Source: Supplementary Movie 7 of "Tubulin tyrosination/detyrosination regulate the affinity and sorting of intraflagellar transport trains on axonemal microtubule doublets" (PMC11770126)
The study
The authors ask whether tubulin tyrosination and detyrosination play a role in intraflagellar transport (IFT) in Chlamydomonas reinhardtii cilia. They developed an ex vivo assay: cells lie over synthetically polymerized microtubules on a coverslip, in buffer with ATP, and a capillary micropipette delivers a tiny dose of detergent (1% Igepal CA-630) to remove the ciliary membrane and release ciliary contents near the microtubules.

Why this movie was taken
It is a control using a labelled ciliary component that is not part of IFT trains. The cells are oda6::IC2-mNeonGreen (yellow; IC2 is an outer-arm dynein intermediate chain). Microtubules are TAMRA-labelled (cyan) and not polarity-marked, so plus and minus ends cannot be told apart. Single-panel TIRF microscopy, 40 ms per frame; the printed clock runs from -0.920 s to +5.360 s. Time zero is presumably the detergent shot, but this is not stated. Scale bar 10 µm.

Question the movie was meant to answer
After the detergent shot, what happens to the IC2 signal, and does any of it land on or move along the microtubules?

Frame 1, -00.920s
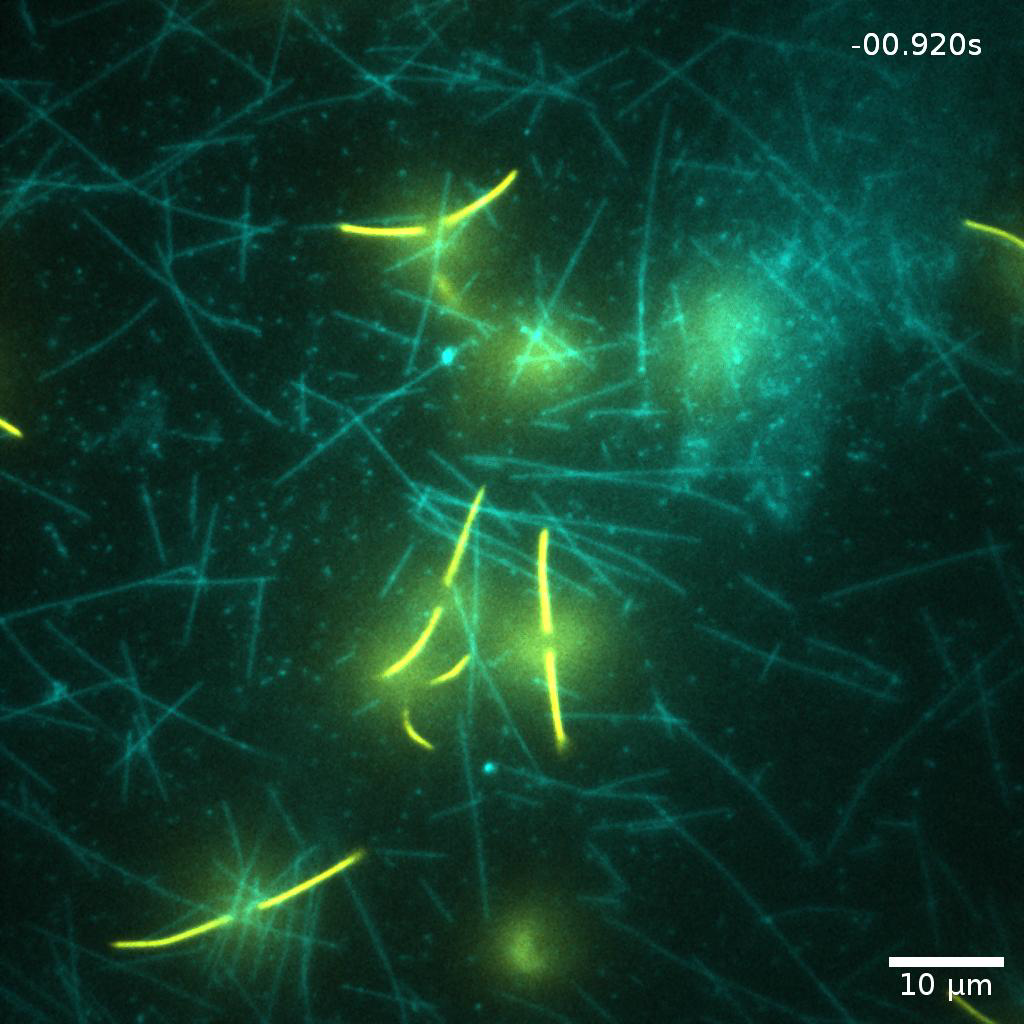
These Chlamydomonas cells are intact, with their cilia lying against a surface coated with synthetic microtubules. IC2-mNeonGreen marks nearly continuous rods about 8 to 11 µm long, often in end-to-end pairs, as expected when a cell spreads its two cilia on glass. The gap within each pair fits the ciliary bases rising toward the cell body, out of the evanescent field. The shorter segments are probably cilia only partly within it. The hazes near many pairs are probably cell bodies, combining autofluorescence with cytoplasmic IC2, since outer arms are known to preassemble there.

IC2 helps anchor outer-arm dynein to its site on each doublet (PMC11496786), while the motor heads step on the neighbouring B-tubule to bend the cilium. The even labelling fits arms docked along the axoneme, and suggests that IC2-mNeonGreen restores the arms oda6 lacks. IFT trains, by contrast, move between doublets and membrane on kinesin-2 and dynein-2; they are unlabelled here.

Detergent should strip the membrane and expose the axoneme to ATP buffer. The control asks whether a docked, non-train component stays put, disperses, or transfers to nearby microtubules. At this moment IC2 is confined to cilia and cells; I see no distinct IC2 on the microtubules, even where a cilium crosses them.

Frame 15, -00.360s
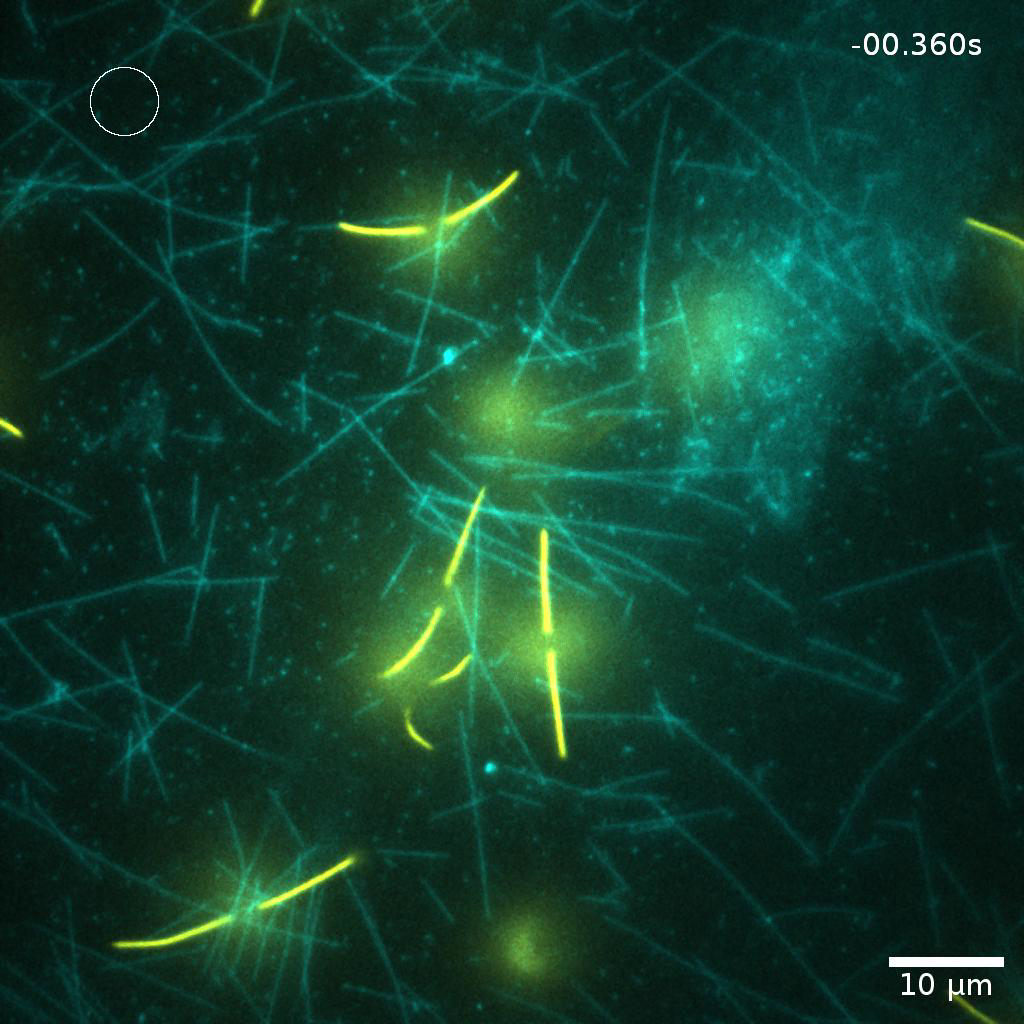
The cells still behave as intact, living cells. The central cell, which has no surface-bound cilia, swims: its body travels about 6 µm in 0.56 s, and two faint fans of IC2 spread from it. The fans turn steadily with the cell, by roughly a right angle over this interval, and the body mostly advances on the side where they lie, so the cell is probably swimming cilia-first on a curved path just above the glass. A Chlamydomonas beat typically lasts about 20 ms, so each 40 ms exposure would blur whole strokes into such fans. The beating suggests that the labelled outer arms are working, although mutants lacking outer arms also swim slowly (PMC11496786).

The surface-bound cilia hold position and stay evenly labelled. The free tip of the lower-left pair flexes and returns, and the lower tip of the vertical pair is blurred at times, so these tips are probably not fully adhered. No pair glides visibly, as expected if opposing cilia pull against each other.

Another cilium flicks in and out at the upper edge, as a beating one would. The circle that the authors use to mark the detergent shot comes on at -0.520 s. It sits in the same corner in their other movies, so it gives the timing of the shot, not its place. I see no IC2 loss or transfer to microtubules, so nothing yet indicates membrane rupture.

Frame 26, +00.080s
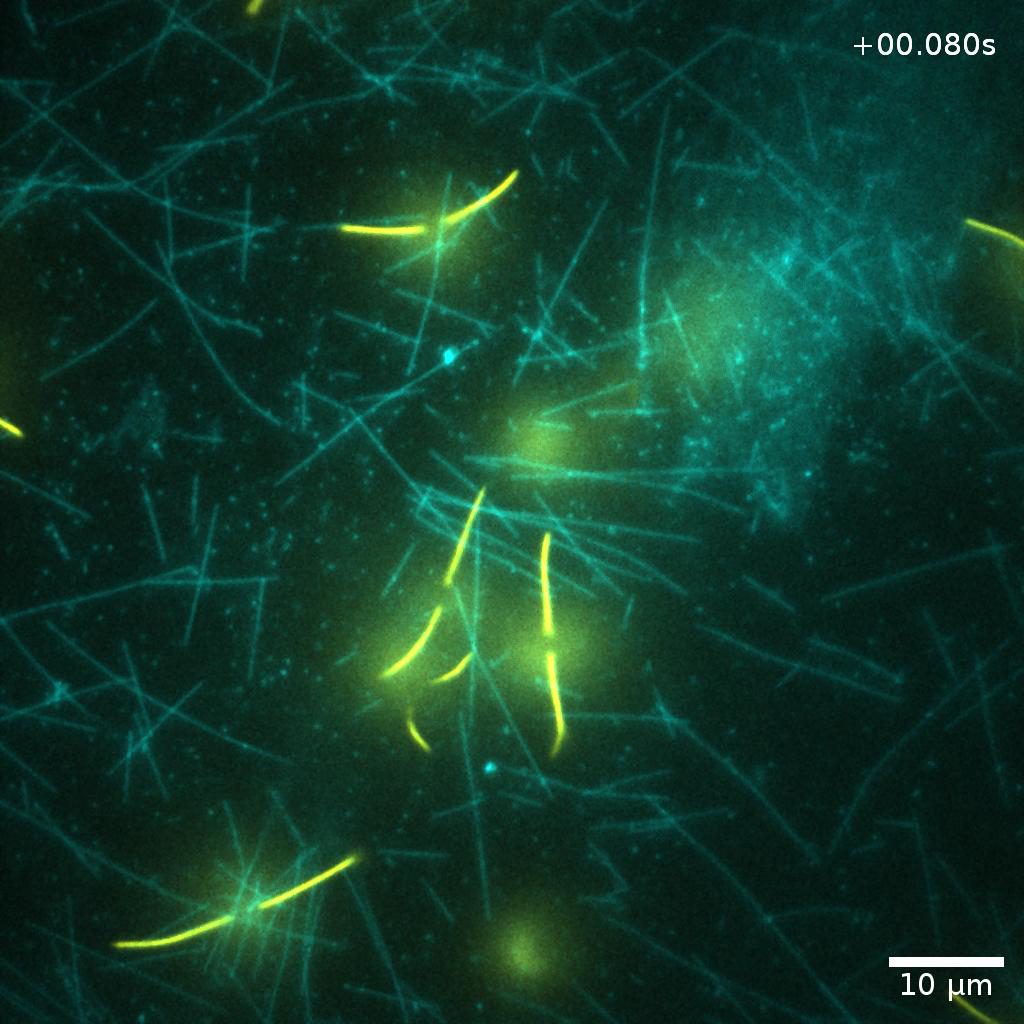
The cells pass through the detergent shot with their cilia still labelled and working. The shot marker stays on until -0.040 s and is gone at time zero, so detergent should only now be arriving. The central cell keeps swimming, about 4 µm in 0.44 s, and the faint IC2 fan on its leading side continues to turn with it, including after zero, consistent with continued beating.

The vertical surface-bound pair becomes more active. From about -0.200 s its lower tip swings farther than its earlier blur: one way at -0.120 s, the other way from -0.040 to +0.080 s, when the upper tip curves to the opposite side. A uniform flow would not easily drive such reversals, so dynein-driven bending of loosely attached tips is more likely. Flow disturbance from the pipette remains possible, since this happens while the shot is marked as on.

Detergent may not yet have reached the cilia, or membrane loss may leave docked arms in place; the IC2 label alone cannot separate these. I see no IC2 dispersal or landing on microtubules.

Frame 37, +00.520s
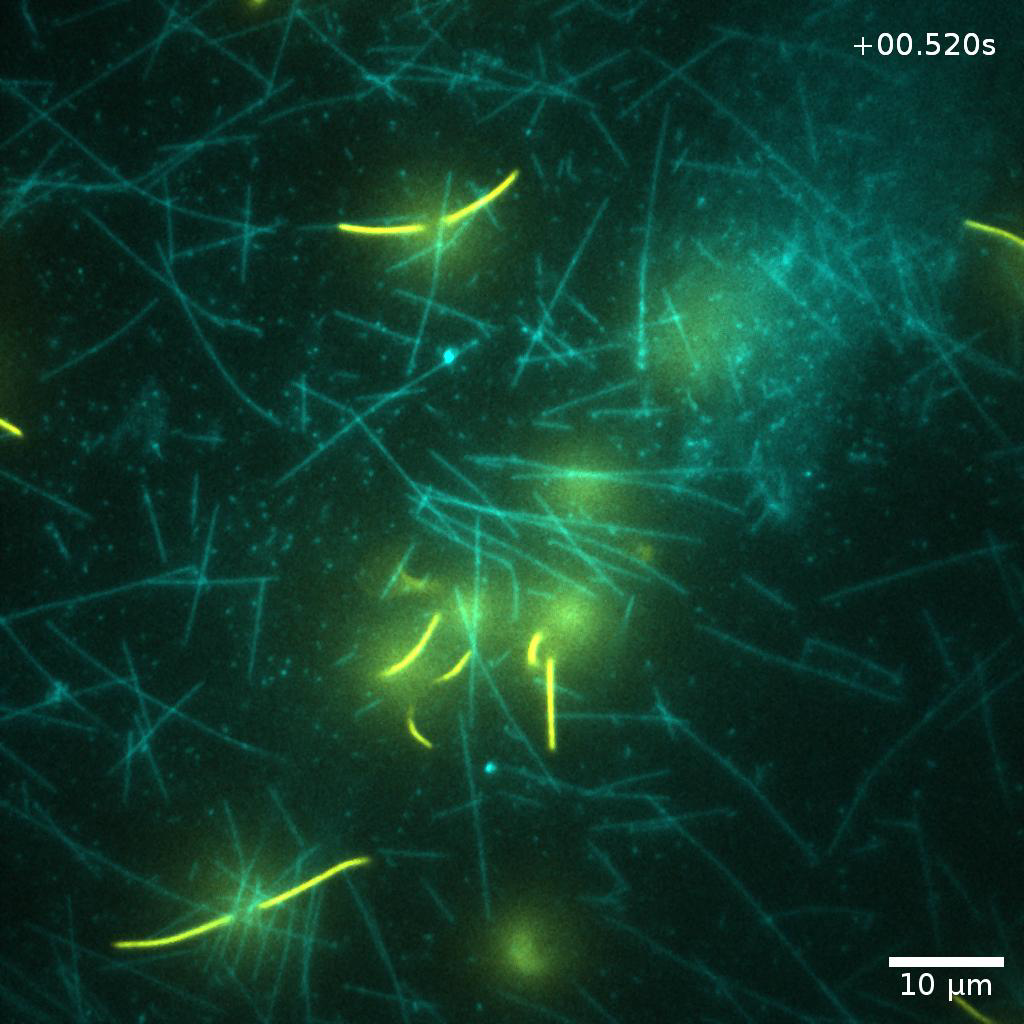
Two neighbouring cells lose their hold on the surface, and each released cilium makes a sweep rather than a sustained beat. The upper cilium of the vertical pair begins to tilt by +0.160 s, sweeps through a blurred fan within one 40 ms exposure at +0.280 s, and by +0.360 s is folded back beside its partner. That resembles a single power stroke. The partner shortens to a stub by +0.400 s, then lies straight again against the glass at +0.440 s as the cell body shifts, so its loss and return were a tilt out of the evanescent field, not loss of outer arms. Both then hold still to +0.520 s. The upper cilium of the adjacent pair bends at its tip by +0.240 s; at +0.440 s only a short proximal piece remains, then a blurred smear near its base, so it has probably lifted too.

Detergent could cause this by removing the membrane glycoproteins through which cilia adhere to glass (PMC3679542), with ATP powering the exposed axonemes. Intact cells pulling free, or pipette flow, fit too. The swimming cell's fan also fades by about +0.400 s, so its beat may be failing or it may be leaving the field.

The distant pairs stay attached and evenly labelled, so any effect is local. I see no IC2 landing on or moving along microtubules.

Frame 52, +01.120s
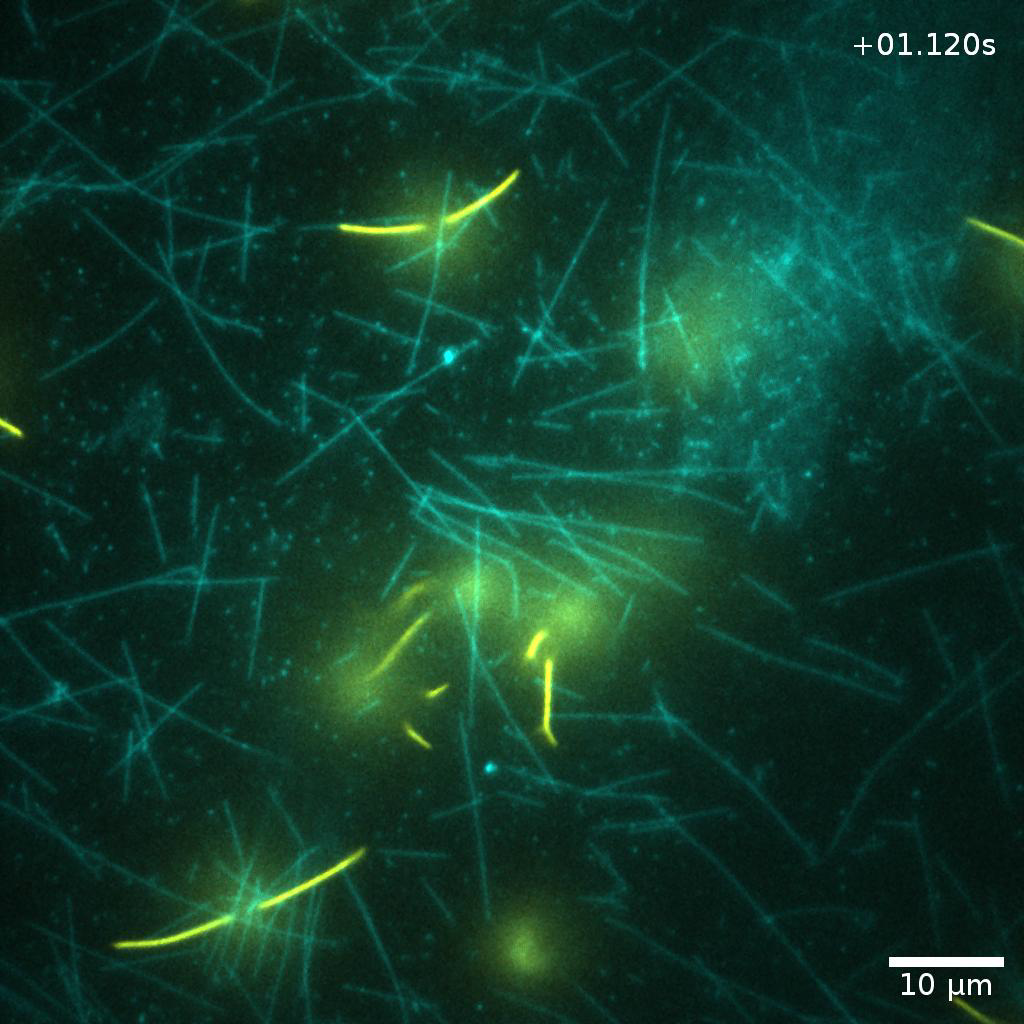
The released cilia hold bent shapes instead of beating. The cilium that had lifted away, or probably the same one, returns to the surface by +0.600 s and folds into a hook. It then keeps nearly the same shape from about +0.720 to +0.920 s, many normal beat periods, before blurring and fading. The folded cilium of the vertical pair also stays bent, while its partner, straight until then, kinks at its distal tip from about +1.000 s. Brief re-adhesion, a calcium-triggered pause, or axonemal dynein uncoordinated after detergent could each explain this.

The left-hand cluster loosens after +1.000 s: its cilia dim or shorten together as a cell-body haze shifts, so they are probably lifting out of the evanescent field rather than shedding arms. The cell that had been swimming drifts away and fades, with no beat fan visible any longer. Distant pairs remain attached, with the lower-left tip still flexing.

I see no IC2 landing or moving on microtubules, and membrane removal remains unproven.

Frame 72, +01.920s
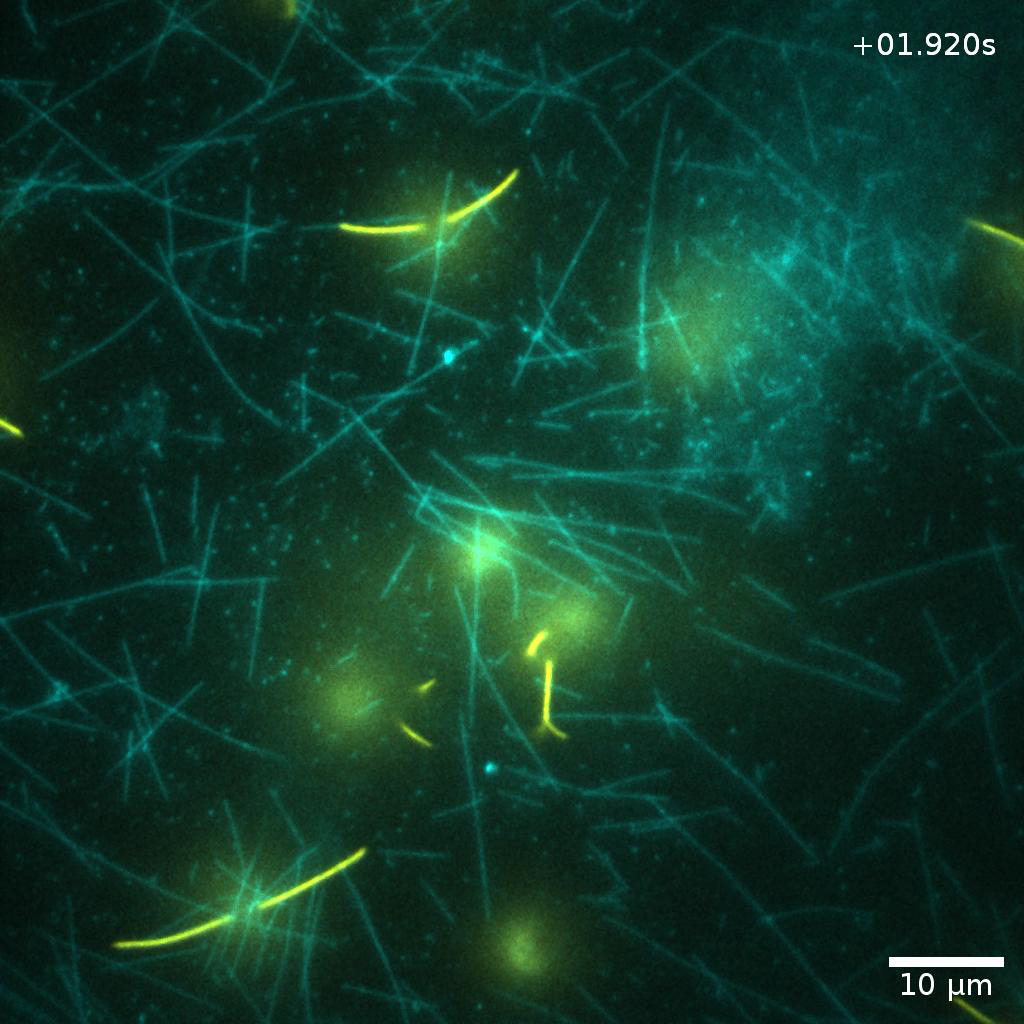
The vertical cilium splits at its distal end while its cell goes quiet. Its kinked tip becomes a fork by about +1.300 s: one sharp branch carries a little under half the IC2 signal of the shaft, and a second, diffuse branch leaves the same point on the other side, probably tilted partly out of the evanescent field. The tip had been nearly as bright as the shaft before it kinked. Two overlapping cilia would each bring a full cilium's signal and make the shaft brighter than one, which it is not. The axoneme has therefore probably frayed into two bundles of doublets, each keeping its share of outer arms. Dynein sliding in ATP can pull doublets apart once they are less restrained, so this is the best sign so far that the membrane has opened here, though nothing in the movie labels it.

The left-hand cluster's long cilium curls into a hook by +1.240 s, is only a short arc at +1.400 s, and is gone by +1.520 s; shortening while it curls suggests it swung out of the evanescent field. The cell body above the vertical pair shifts about 4 µm and brightens by +1.520 s, probably settling closer to the glass.

The remaining shafts keep their IC2. Microtubules crossing the brightened cell body gain only its diffuse haze; I see no discrete IC2 landing or moving along them.

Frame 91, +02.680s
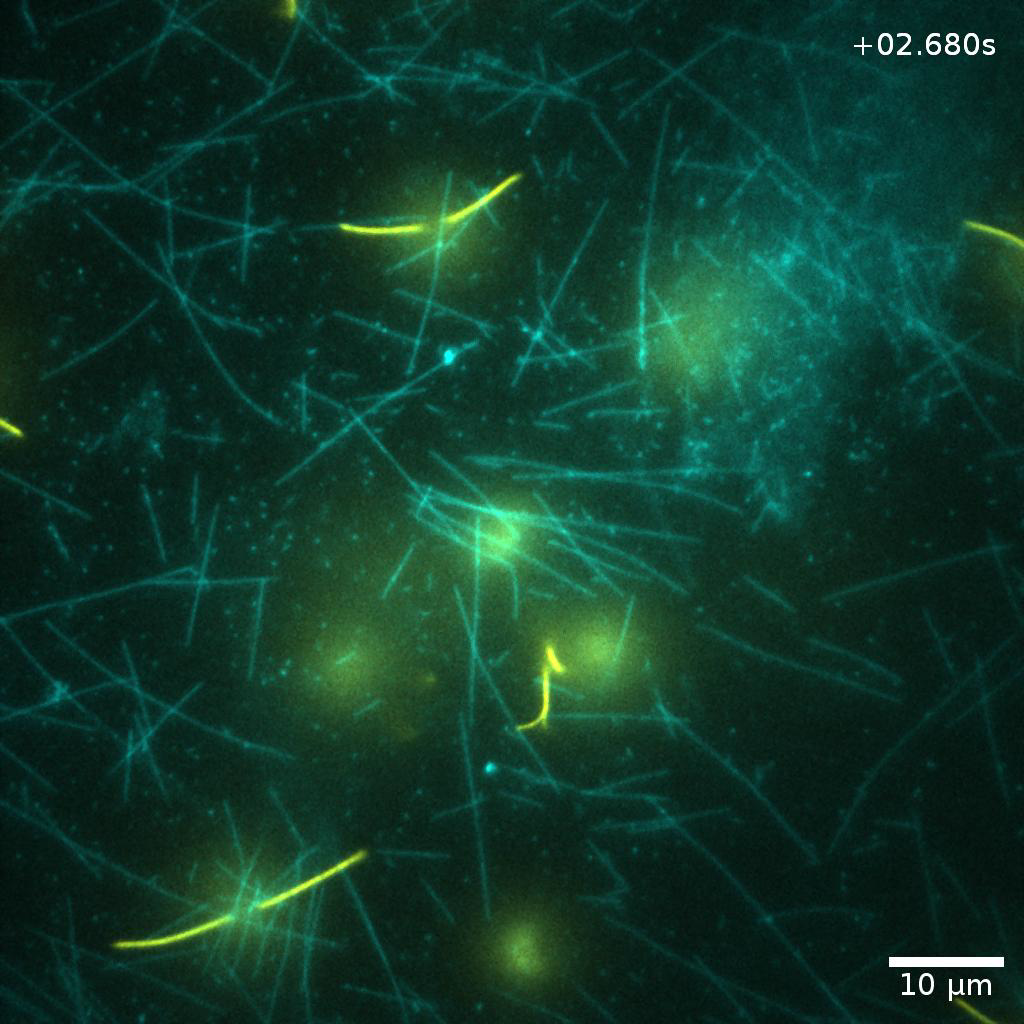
The vertical cilium's fork opens fully, which strengthens the case that its axoneme has frayed. At about +2.200 s two equally sharp branches curve away from one point, each carrying close to half the shaft's IC2 signal, so together they account for the whole shaft. That is what two doublet bundles with their docked outer arms should show. The left branch then stays in focus, while the right one blurs and shrinks to a short spur by +2.680 s, probably lifting out of the evanescent field.

The cells near the shot are still turned and displaced, but slowly, with no visible beat cycle. Beside the vertical cilium, the cell body moves about 4 µm as the short IC2-labelled piece next to it, probably the proximal part of the second cilium, rotates by roughly 100° in about half a second. Meanwhile the left-hand cell body shifts about 3 µm the opposite way, and its last two ciliary segments blur and fade, probably lifting out of the field; a faint spot remains of one. Opposing movements argue against simple uniform flow; residual dynein force or pivoting on remaining attachments could explain them.

The remaining shafts keep strong IC2, as docked arms should. Distant pairs stay attached, and I see no IC2 landing on or moving along microtubules.

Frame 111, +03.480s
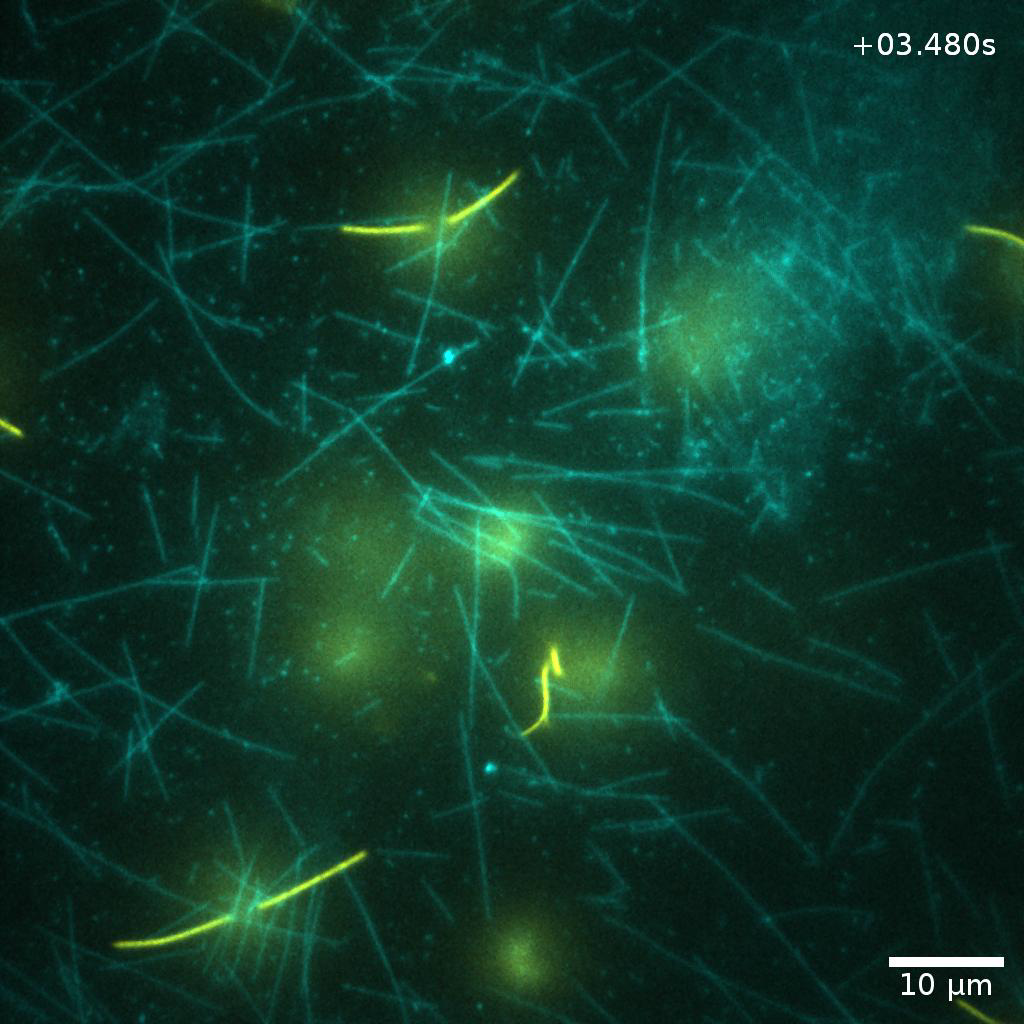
The cells near the shot are settling into a nearly static state: the cilia keep their bent shapes for 0.8 s, many normal beat periods, so their dyneins are no longer producing a coordinated beat. The short IC2-labelled piece beside the vertical cilium turns only slightly more upright, far less than its earlier swing, while the adjacent cell body dims and shifts by about 2 µm, probably moving away from the glass.

The vertical cilium has not rejoined. Its one sharp, curved tip still carries only about half the shaft's IC2 signal and is visibly thinner, and a small spur marks where the other branch leaves. The second bundle of doublets has therefore probably risen out of the evanescent field rather than closed back onto the first.

Beside the left-hand cell body a second, broad haze grows brighter as its centre drifts about 4 µm. A cell body moving in explains the drift best, although soluble IC2 released from a cell could add to it.

The shaft stays strongly labelled, so most outer arms apparently remain docked. Distant pairs stay attached. I see no discrete IC2 landing on or travelling along microtubules, only broad cell-associated haze over them.

